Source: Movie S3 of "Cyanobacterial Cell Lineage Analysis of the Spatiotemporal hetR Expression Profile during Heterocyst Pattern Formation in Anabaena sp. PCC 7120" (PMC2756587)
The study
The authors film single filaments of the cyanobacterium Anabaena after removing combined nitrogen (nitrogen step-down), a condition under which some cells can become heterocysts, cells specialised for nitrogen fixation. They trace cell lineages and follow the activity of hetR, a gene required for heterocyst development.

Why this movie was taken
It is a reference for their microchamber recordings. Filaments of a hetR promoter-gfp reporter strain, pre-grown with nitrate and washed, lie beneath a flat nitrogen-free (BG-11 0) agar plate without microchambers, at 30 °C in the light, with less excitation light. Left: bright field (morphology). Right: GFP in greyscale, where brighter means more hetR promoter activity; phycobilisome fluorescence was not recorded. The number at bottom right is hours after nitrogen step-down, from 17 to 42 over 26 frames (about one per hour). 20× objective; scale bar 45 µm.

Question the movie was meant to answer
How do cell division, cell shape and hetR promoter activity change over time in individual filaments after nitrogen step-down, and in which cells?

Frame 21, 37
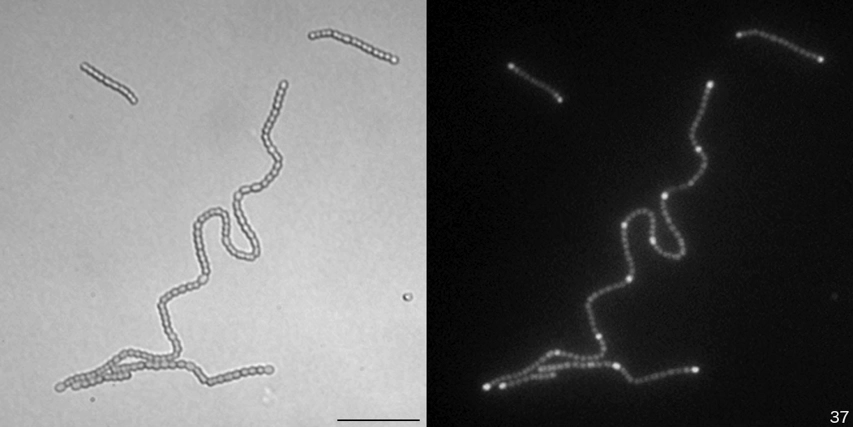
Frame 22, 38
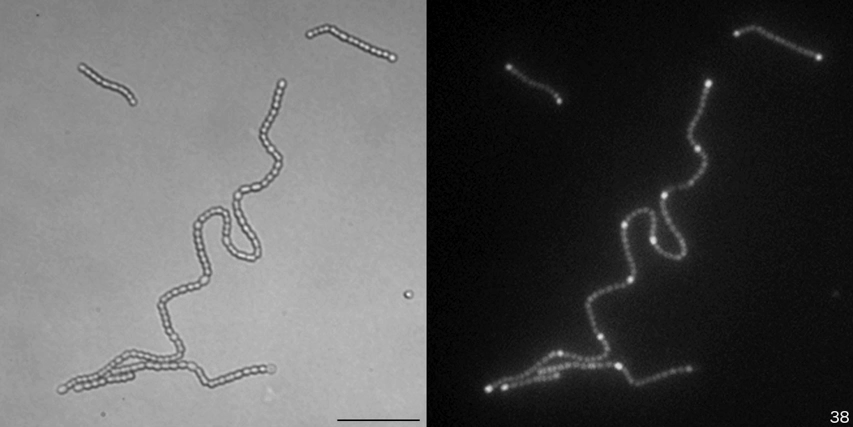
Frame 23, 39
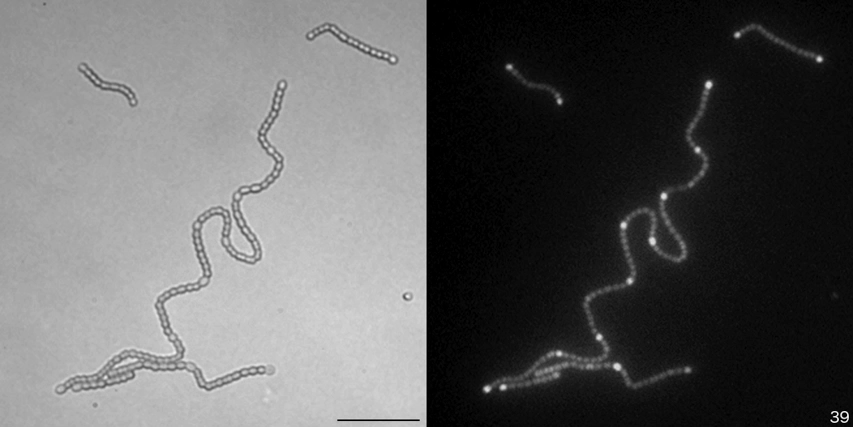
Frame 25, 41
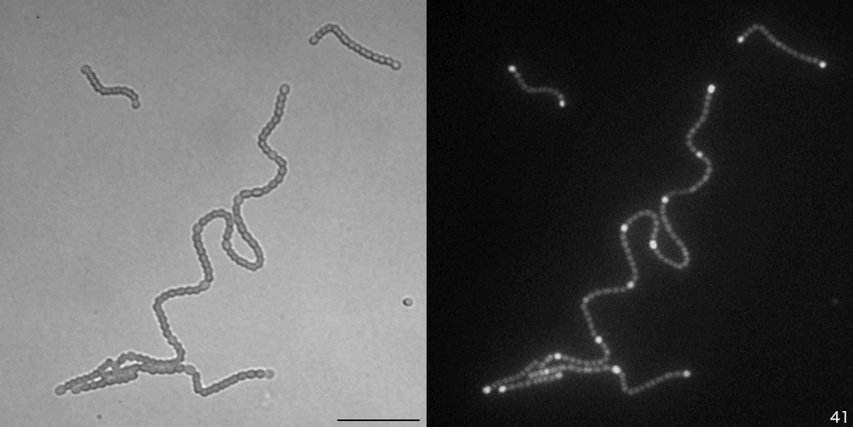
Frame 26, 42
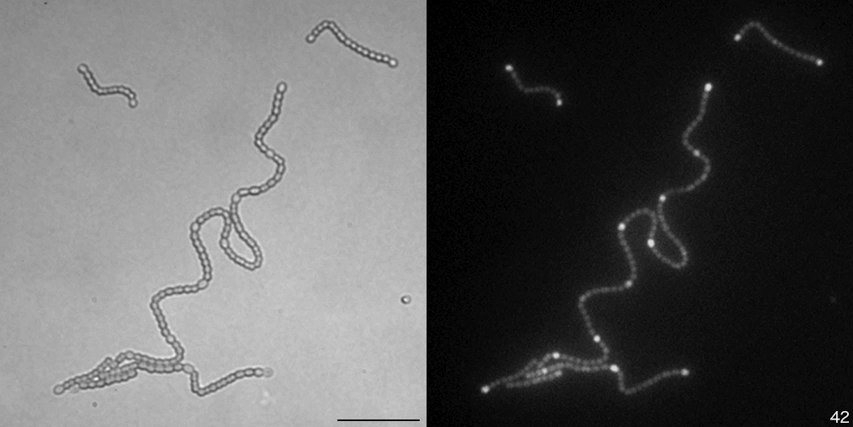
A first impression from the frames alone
Two strongly reporter-positive terminal cells lose almost all GFP within about an hour. Seen: the arm tip is bright at 37 h and a faint ghost at 38 h; the inner tip is bright at 41 h and pale at 42 h. Nearby cells stay visible, so focus alone does not explain it. Established: stable GFP should not disappear in an hour through promoter shutdown. Inference: contents were lost by lysis or leakage. Both are opposite ends of one original chain, while the ends of the long and small filaments survive, so filament history, early onset of high hetR, or chance are all possible. Interior leaders of similar apparent stage survive, so having one free pole may matter.

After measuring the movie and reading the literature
Two bright end cells empty under flat agar
Two strongly glowing end cells of one cyanobacterial chain abruptly became pale, dark-to-fluorescence shells, probably by bursting, a kind of damage the authors already mention for filaments grown under flat agar.

First, what is missing: no integrity dye, second fluorophore or force measurement exists here, and swelling before loss could not be measured. Lysis and its cause are therefore inferred.

Cells of Anabaena that become heterocysts raise hetR and enlarge. In Movie S3, 2 of 16 bright cells suddenly lose their reporter. The free-arm tip falls from 174 grey levels at 37 h to 15 at 38 h and stays at 9-13 to the end. The inner tip falls from 182 to 10 at 41 to 42 h, but only the last frame shows it. Pale shells remain in bright field; for the inner tip the contrast number does not fall, so this rests on eye. The other 14 bright cells lose at most 21% in any step, though many dim a little in the last one. Focus or bleaching of the field does not explain a loss above 90%.

Burst cells are the best reading: stable GFP outlives its promoter (established knowledge), and shells replace refractile cells. The two cells started as ends of one chain, but the chain broke between 34 and 35 h.

A special risk at free poles is not supported: 2 of 8 ends against 0 of 8 interior cells is compatible with chance, 6 ends survive, and an enlarged interior cell becomes a ghost in Movie S4. S4 was taken without fluorescence observation, so strong excitation is not required for ghosting, though it may contribute in S3. S4 ghosts are visual; one has an inconclusive contrast measure. No ghost was noticed in sampled microchamber frames, but cells were not scored one by one.

The source states that under flat agar cells were often fragmented "and even bleached after abnormal expansion". Fig S2D draws S4 lineages that stop near the times of the two ghosts. For S3, Figs S2C, S3B, S5 and S7 follow what I infer is the long filament and show no loss, so these two cells are not plotted.

The cell next to the emptied arm tip later raised its hetR signal from 89 to about 145. Yet two dim cells elsewhere rose too without such a neighbour, and the inner tip gives no later frame. This is one case and not specific.

The event is real, ordinary in kind for this culture, and described in general by the authors. Interest is low.

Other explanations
1. Promoter shutdown or GFP turnover, about 2%: against, about 90-95% lost in one hour together with the BF rim.
2. Focus, drift or scaling artefact, about 1%: against, 14 of 16 bright cells lose at most 21% per step.
3. Departure of the cell, about 2% (arm) and 5% (inner): against, shells in place; the inner shell is faint.
4. Blue-light damage as main cause, about 15%: for, excitation was used in S3; against, S4 had no fluorescence observation and still has ghosts, 14 of 16 bright cells survive. A contribution is open.
5. Free pole as risk factor, about 10-15%: for, losses are 2 of 8 ends and 0 of 8 interior bright cells, which by my exact calculation is p about 0.23 one-sided; against, 6 of 8 ends survive and S4 has an interior loss.
6. Early hetR onset or shared history of the short chain: the arm tip was bright early, the inner tip only from about 33-34 h. Both ends of the one chain were lost (2 of 2) and 0 of 6 other ends, but these cells share one position and history. Not separable with n = 1 chain.
7. Programmed death: not tested.

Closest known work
PMC2756587 (opened; the source) is nearest: same movies and condition, bleaching after expansion and fragmentation stated in general. Left as new: only the hour-scale GFP loss of two named cells.
PMC7761841 (opened, passages): loss of HetR inhibitors gives fragmentation and cell lysis; differs in being mutants and not single-cell time-lapse.
PMC6391411 (opened, passages): ZipN-depleted Anabaena cells enlarge, detach and lyse; different cause.
PMC9410556, PMC6160991 (not opened, abstracts only): terminal heterocysts and leakage; lateral inhibition.

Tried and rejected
Field-wide bleaching, focus and scaling. GFP passing to the neighbour or a visible GFP cloud (none). Diameter as a swelling test: values jump 0.8-13 px, not usable. BF contrast for the inner tip: no fall. BF range for the S4 end cell: inconclusive. Excess risk at free poles: 2 of 8 versus 0 of 8, not significant. Neighbour rise as specific to the loss: weakened by two other rising cells. S1 break at frame 72: no clear ghost. Seven searches found no closer time-lapse report, which covers only titles and abstracts in the open part of PubMed Central.

